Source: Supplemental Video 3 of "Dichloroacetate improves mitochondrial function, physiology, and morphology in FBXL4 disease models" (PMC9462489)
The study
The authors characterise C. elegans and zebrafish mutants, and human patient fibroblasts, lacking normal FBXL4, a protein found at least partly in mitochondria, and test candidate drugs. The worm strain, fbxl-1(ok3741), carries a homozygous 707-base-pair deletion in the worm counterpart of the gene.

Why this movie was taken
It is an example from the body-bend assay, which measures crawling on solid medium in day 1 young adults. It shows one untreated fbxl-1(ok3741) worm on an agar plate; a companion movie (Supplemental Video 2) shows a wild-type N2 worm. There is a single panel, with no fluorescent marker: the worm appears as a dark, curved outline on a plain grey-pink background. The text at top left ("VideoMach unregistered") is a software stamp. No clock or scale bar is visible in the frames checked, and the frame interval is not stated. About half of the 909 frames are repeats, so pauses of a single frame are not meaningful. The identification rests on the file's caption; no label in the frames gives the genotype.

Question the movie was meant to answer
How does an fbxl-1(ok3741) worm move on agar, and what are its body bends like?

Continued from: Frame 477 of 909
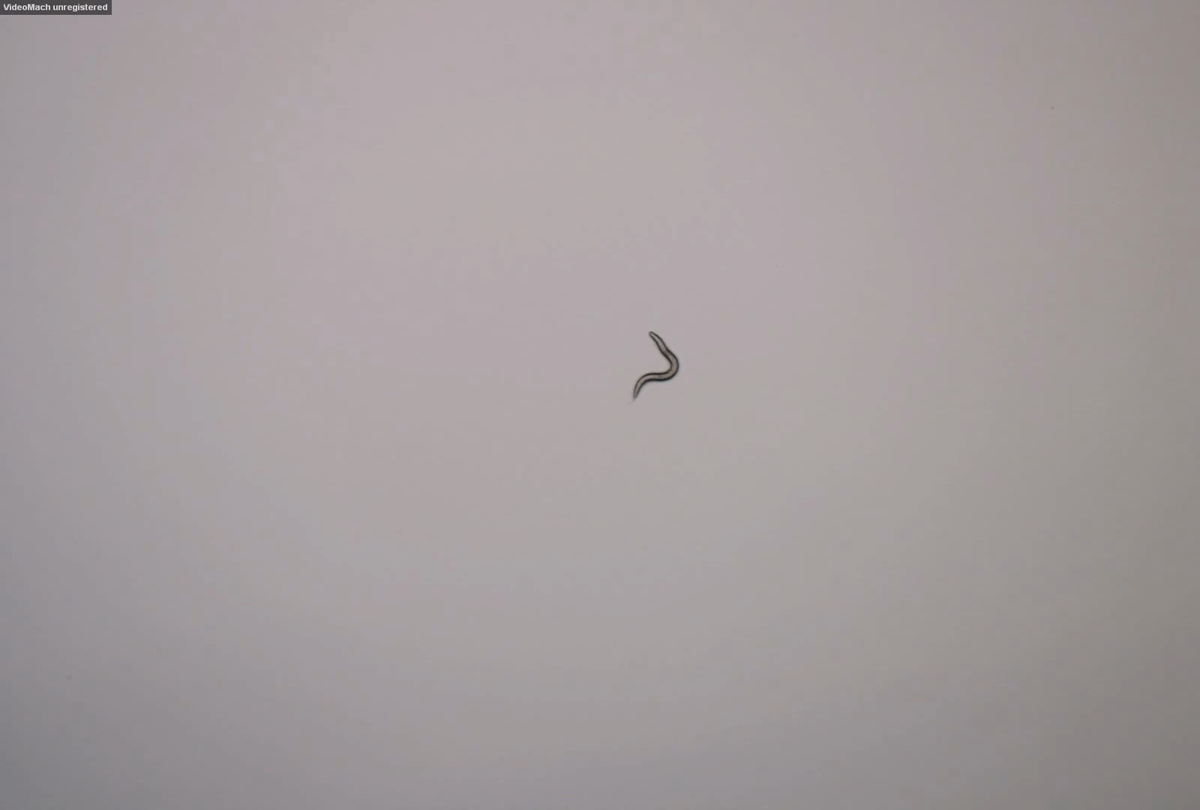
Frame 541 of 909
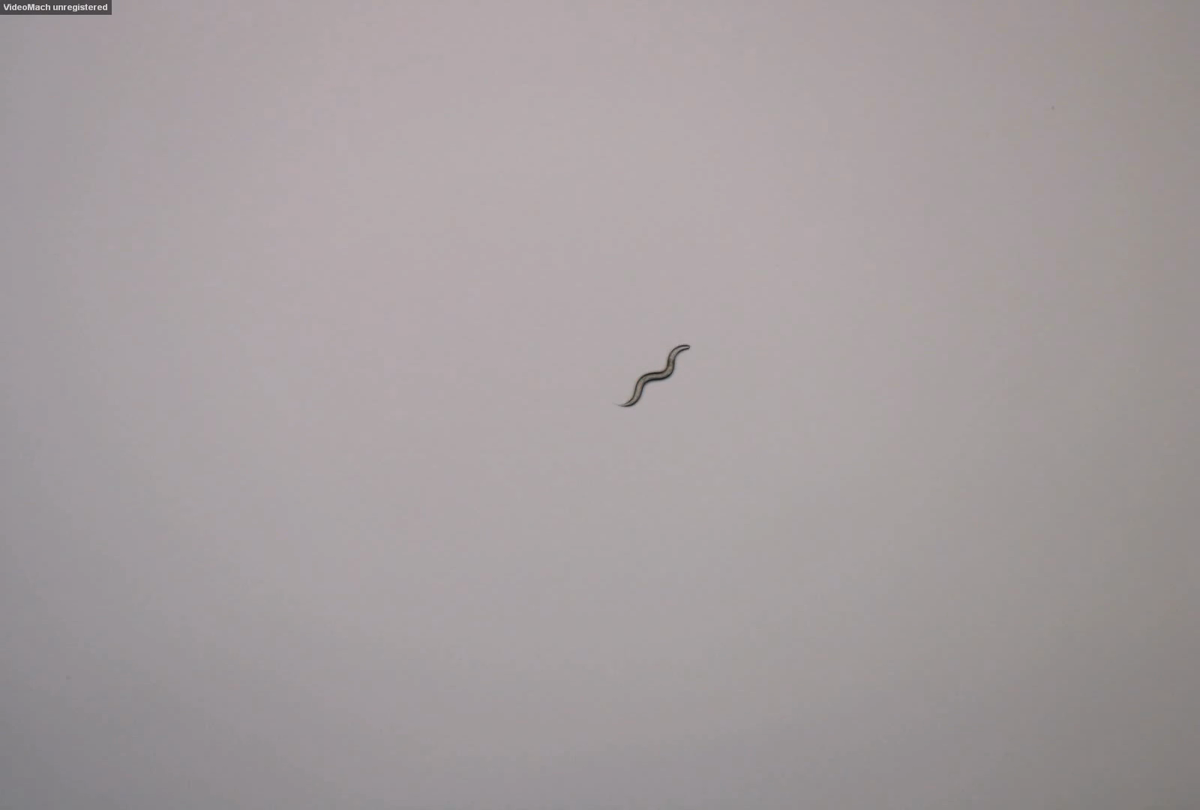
The worm hesitates, reverses again and abandons the sharp turn it had just made. After barely moving at first, the head is pulled back and the tail backs up by roughly a fifth of a body length. A new bend forms at the tail as the body slides back through the bend left by the hook. A tail-to-head wave therefore still forms in this mutant, probably through renewed A-type motor neuron dominance.

The backward motion then stops. The tail stays almost fixed while the head swings and curls to the opposite side, so the overall body axis changes little but the new heading is lost. Head motor neurons are probably steering while the body's drive is balanced between forward and backward programs; little sustained forward propagation is visible yet.

Head bending without matching travel suggests that frequent switching and poor forward commitment limit progress here. Altered command-circuit balance, normal local searching or low energy supply could each contribute. The active head swing argues against general muscle exhaustion, though not against weaker drive to the body.

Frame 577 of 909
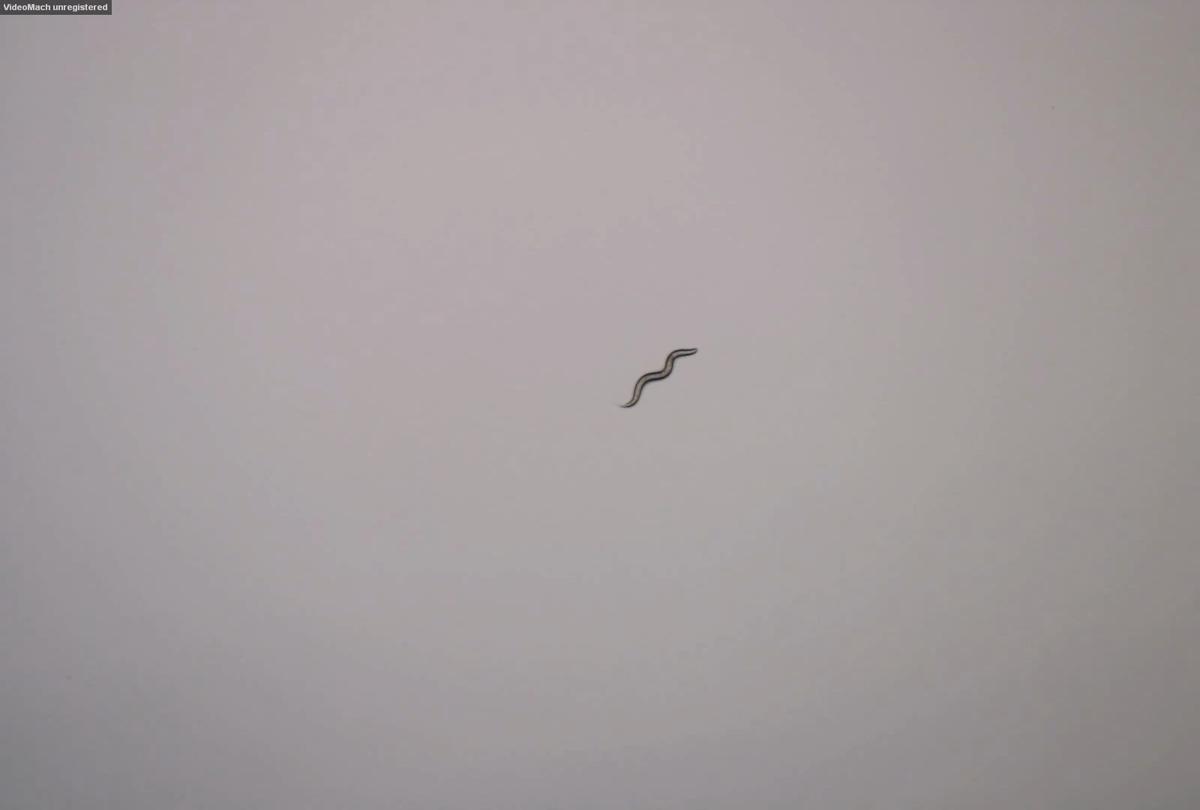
The worm pauses while its head keeps exploring, so head and body drive are largely uncoupled here. The tip straightens out of its curl, bends back to the same side, and then makes a smaller flick out and back, while the bends from mid-body to tail hardly change. The body makes essentially no headway, no more than a fiftieth of its length, and none of the head swings travels back as a full body bend.

In worms generally, nerve-ring motor neurons such as RMD and SMD drive the head and neck muscles, allowing small head movements without full body undulation. The B-type neurons are probably too weakly active to propagate these swings, or the swings are too brief and shallow to recruit them. The held curves need not mean sustained contraction, because surface film and friction can help preserve posture.

The mobile head argues against whole-body quiescence or paralysis. An ordinary pause after a reversal, low AVB drive or limited energy in body muscle all remain possible.

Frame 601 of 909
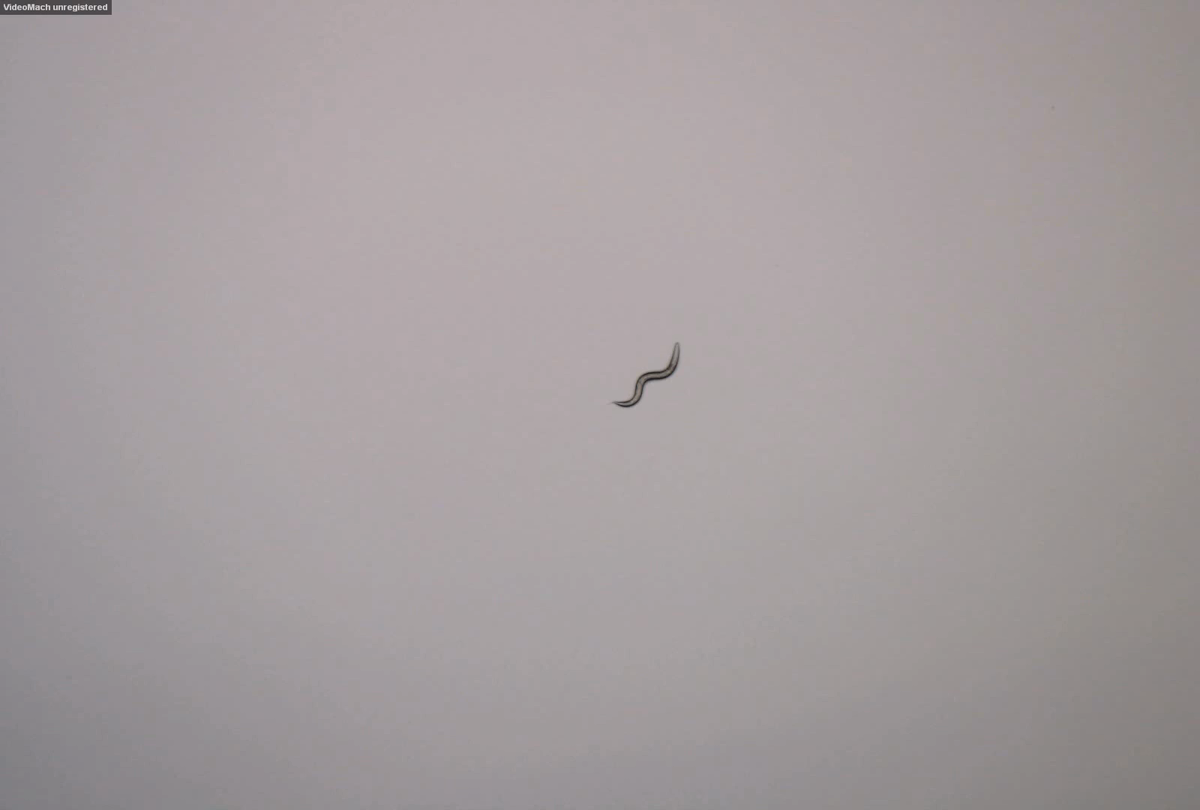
The pause ends in another short reversal, as the body rejoins the head in moving. The head first bends a little further to the same side while the body stays put, then swings quickly through roughly a right angle to the opposite side. As this swing develops, the tail begins to back up, covering a little under a tenth of a body length. The mid-body bends stay nearly fixed on the agar and the tail bend deepens, so the body is sliding back through its own curves while the former head bend disappears.

Transient dominance of AVA/A-type neurons probably drives the backing, with SMD and RMD neurons redirecting the head. Recruitment of the posterior muscles so soon after the pause makes exhausted body muscle a less likely cause; low forward drive or an ordinary pause fits better, though milder energy limitation remains possible. The repeated short reversals again cancel much of this mutant's forward travel.

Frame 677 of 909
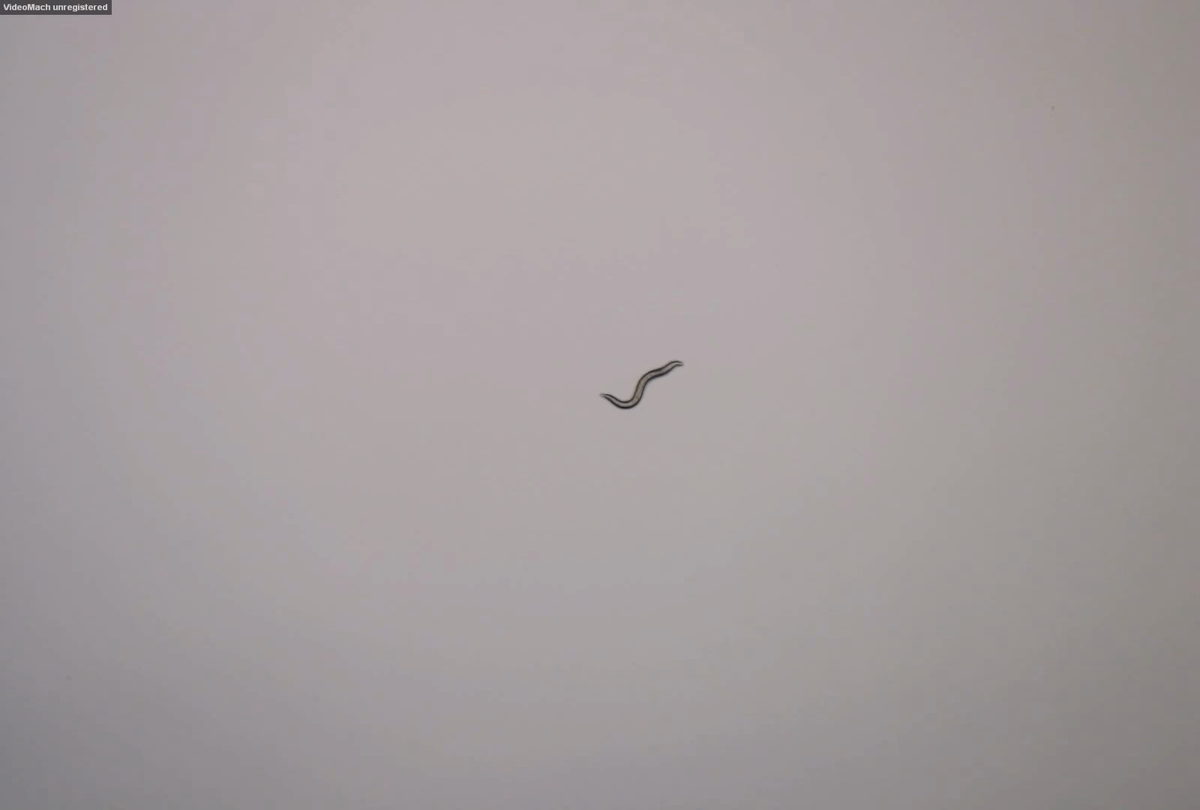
The worm's last reversal stalls almost at once, and after another pause a new reversal begins. For about two thirds of the interval the tail and mid-body bends barely move while the head curls toward one side, uncurls with a small flick of the tip the other way, and straightens. Head and body drive are thus uncoupled again, and these head swings are not passed backward.

The tail then backs up by roughly an eighth of a body length and turns, leaving a deeper posterior bend, while the head is drawn back and swings to the opposite side, flattening the bend behind it. The mid-body curves stay nearly in place, so a tail-to-head wave has resumed, probably as A-type neurons regain dominance.

This second pause-then-reversal weakens the idea of a single chance hesitation. Low forward drive is a good fit, but local searching or limited energy could also contribute; the renewed tail bend argues only against muscle that cannot contract.

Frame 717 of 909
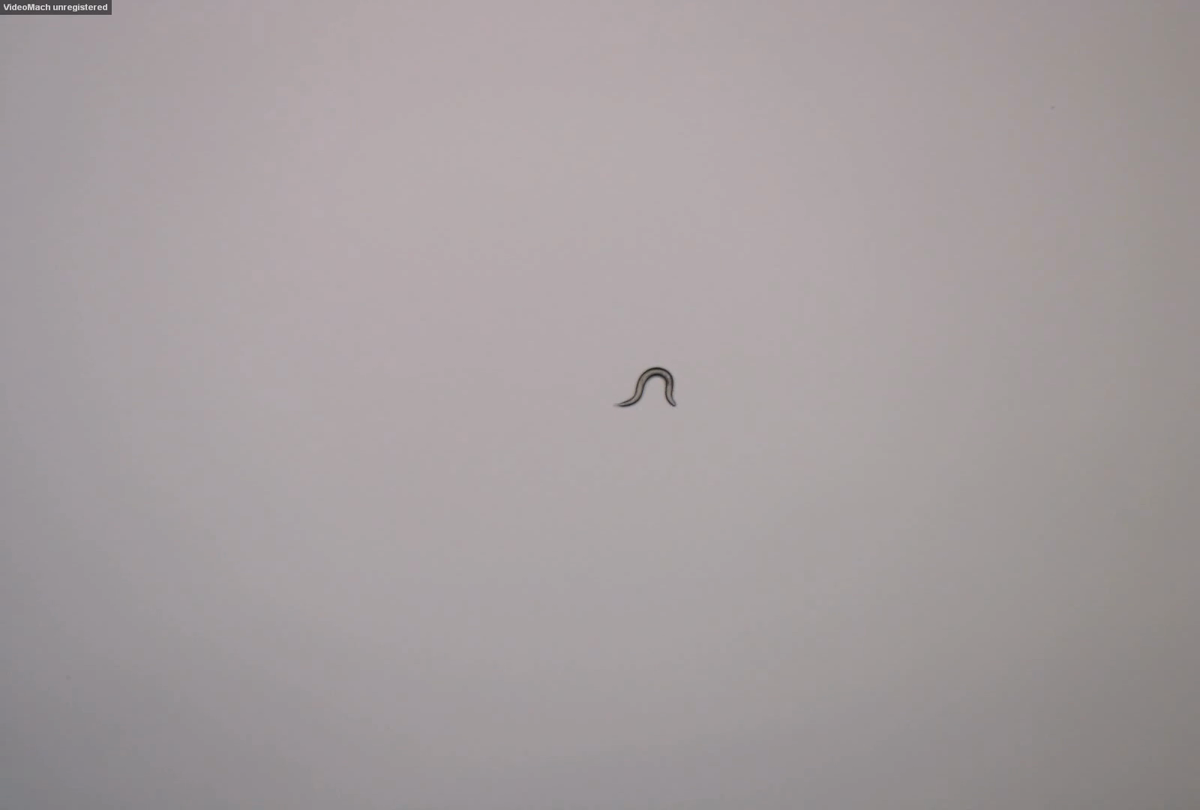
The worm ends its reversal almost at once and makes another deep turn, this time with forward travel following it. The tail holds still while the head curls to one side and briefly opens. The head then swings strongly to that same side, until the tip hooks back toward the body. The tail begins to advance as this hook deepens, gaining roughly a sixth of a body length. The rear bend partly runs off the tail, so head-to-tail propagation has resumed. At the end the tip uncurls outward, leaving the anterior roughly at a right angle to its former heading.

This again resembles a reversal-coupled reorientation, probably with rising AVB/B-type activity and SMD and RIV neurons biasing the head. The hook stays open, so it is not a full omega turn. Unlike the earlier swings during pauses, this bend is joined by body propulsion, so the uncoupling was temporary and the posterior muscles could still be recruited. That makes lasting exhaustion less likely, though intermittent forward drive or milder energy limitation could remain.

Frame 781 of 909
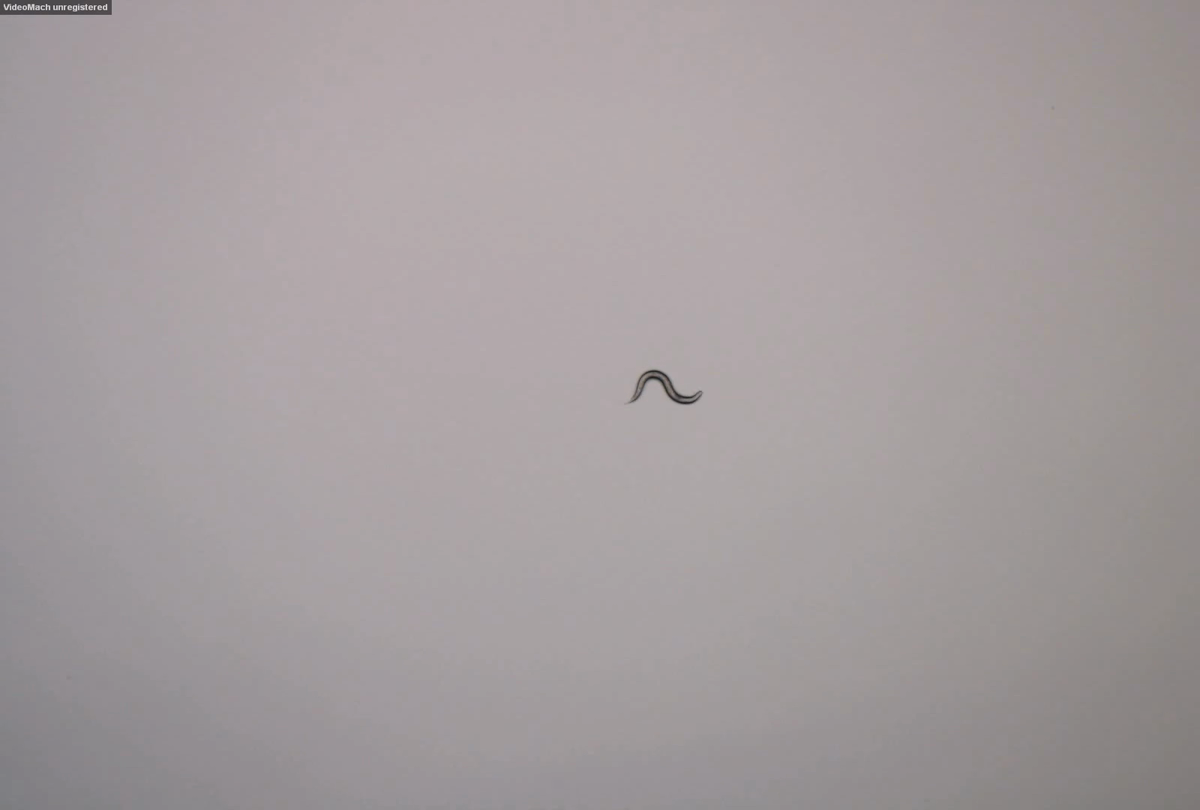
The worm keeps its forward program but opens out the deep turn, so the new heading is largely lost without a reversal. The head uncurls slowly while the tail stays put, then reaches outward as the tail advances. After a brief near-halt with a small tip dip, the head curls further in the direction of uncurling. The anterior now runs roughly along the overall body axis, ending in a fresh bend of opposite sense.

The deep bend stays nearly fixed on the agar but opens and comes to lie closer to the tail, while the old tail bend mostly runs off. Opposing anterior muscles have probably exchanged dominance, with B-type neurons maintaining the curve as it passes backward.

The tail gains only about a tenth of a body length, mostly in one short burst. With no reversal visible, this slow half-cycle supports weak or intermittent forward drive in this mutant; steering or limited energy could also contribute.

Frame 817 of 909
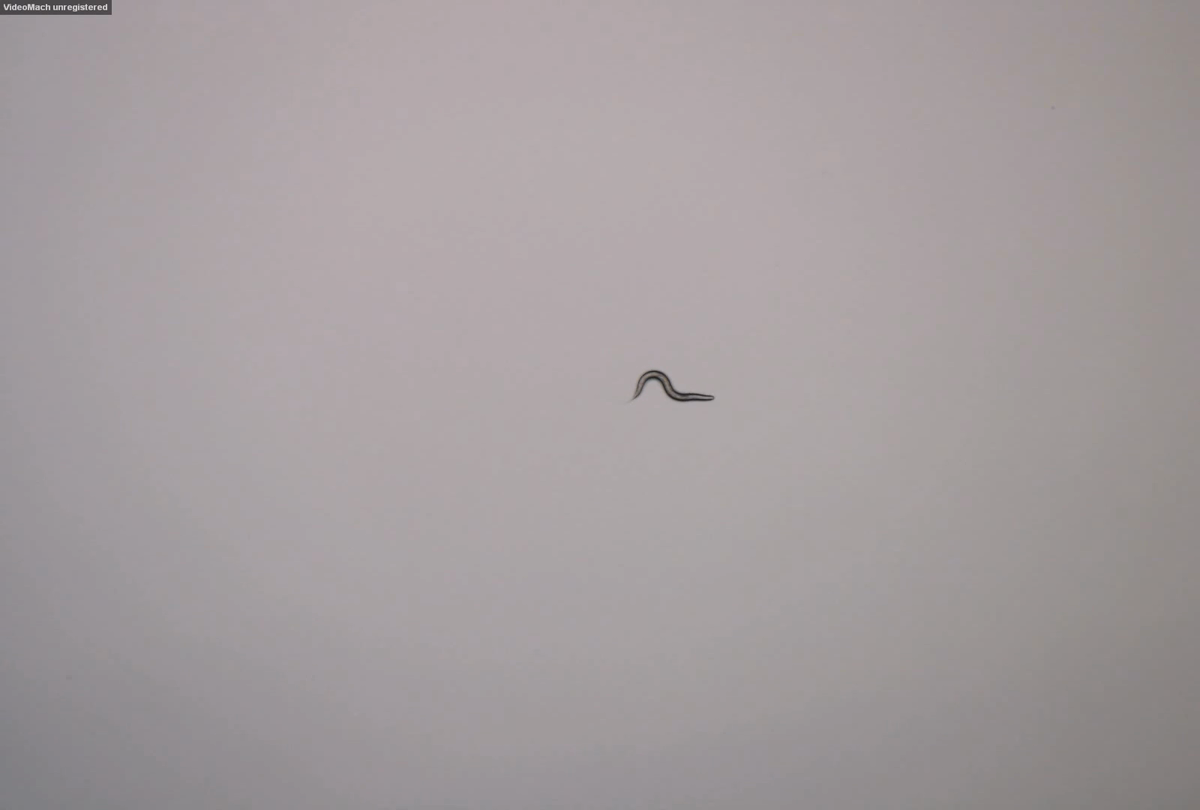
The worm is creeping forward with its posterior nearly idle, while the head makes only small exploratory swings. The fresh head bend uncurls early, and the tip then goes slightly past straight, returns, and dips the same way again before levelling out. None of these flicks becomes a full body bend. The anterior ends almost straight, keeping just the rear part of the former head bend, while the deep bend behind it stays fixed on the agar.

The tail gains only about a twentieth of a body length, and much of the head's advance comes from straightening. RMD and SMD neurons are probably still alternating the head muscles, but too weakly or briefly to recruit B-type neurons behind.

This resembles the earlier pauses, but with slow forward drift and no visible reversal, so switching cannot explain this low progress. It fits weak forward drive; an ordinary slow phase or limited energy could contribute. Normal-looking posture need not mean normal propulsion.

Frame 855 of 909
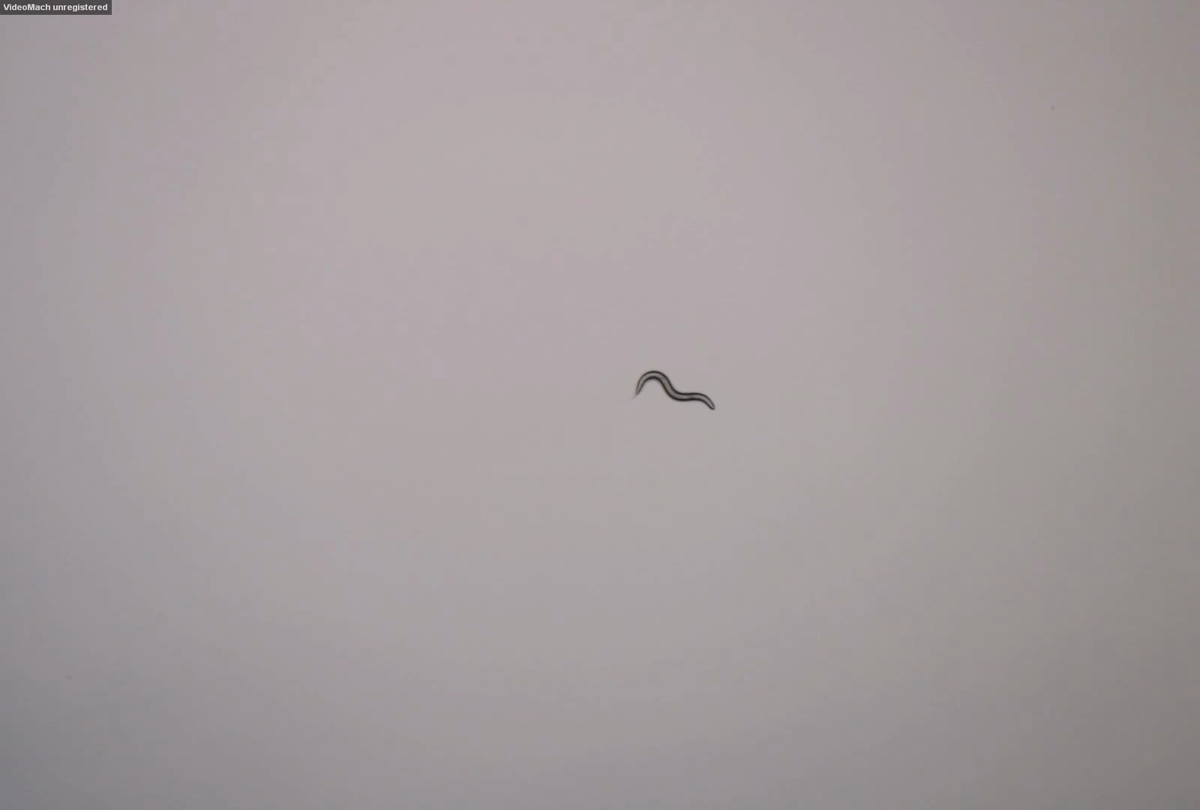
The worm stays in its nearly idle phase, but its head finally begins a larger bend. The tip dips gently to one side, levels out, then dips the same way again and further, to roughly 45 degrees by the end. This recruits the neck as well as the tip and restores three alternating bends along the body. The middle and rear bends hardly change on the agar, and the tail creeps forward by less than a twentieth of a body length, with no reversal visible.

RMD and SMD neurons probably drove the first small swing, and stronger or longer drive to the same side could explain the second. The new bend could seed a forward wave if B-type neurons behind it respond, but it has not yet travelled backward.

This extends the low-progress phase in this mutant and again fits weak or intermittent forward drive. The mobile head argues against whole-body paralysis, but cannot distinguish an ordinary slow phase from limited energy in body muscle or neurons.

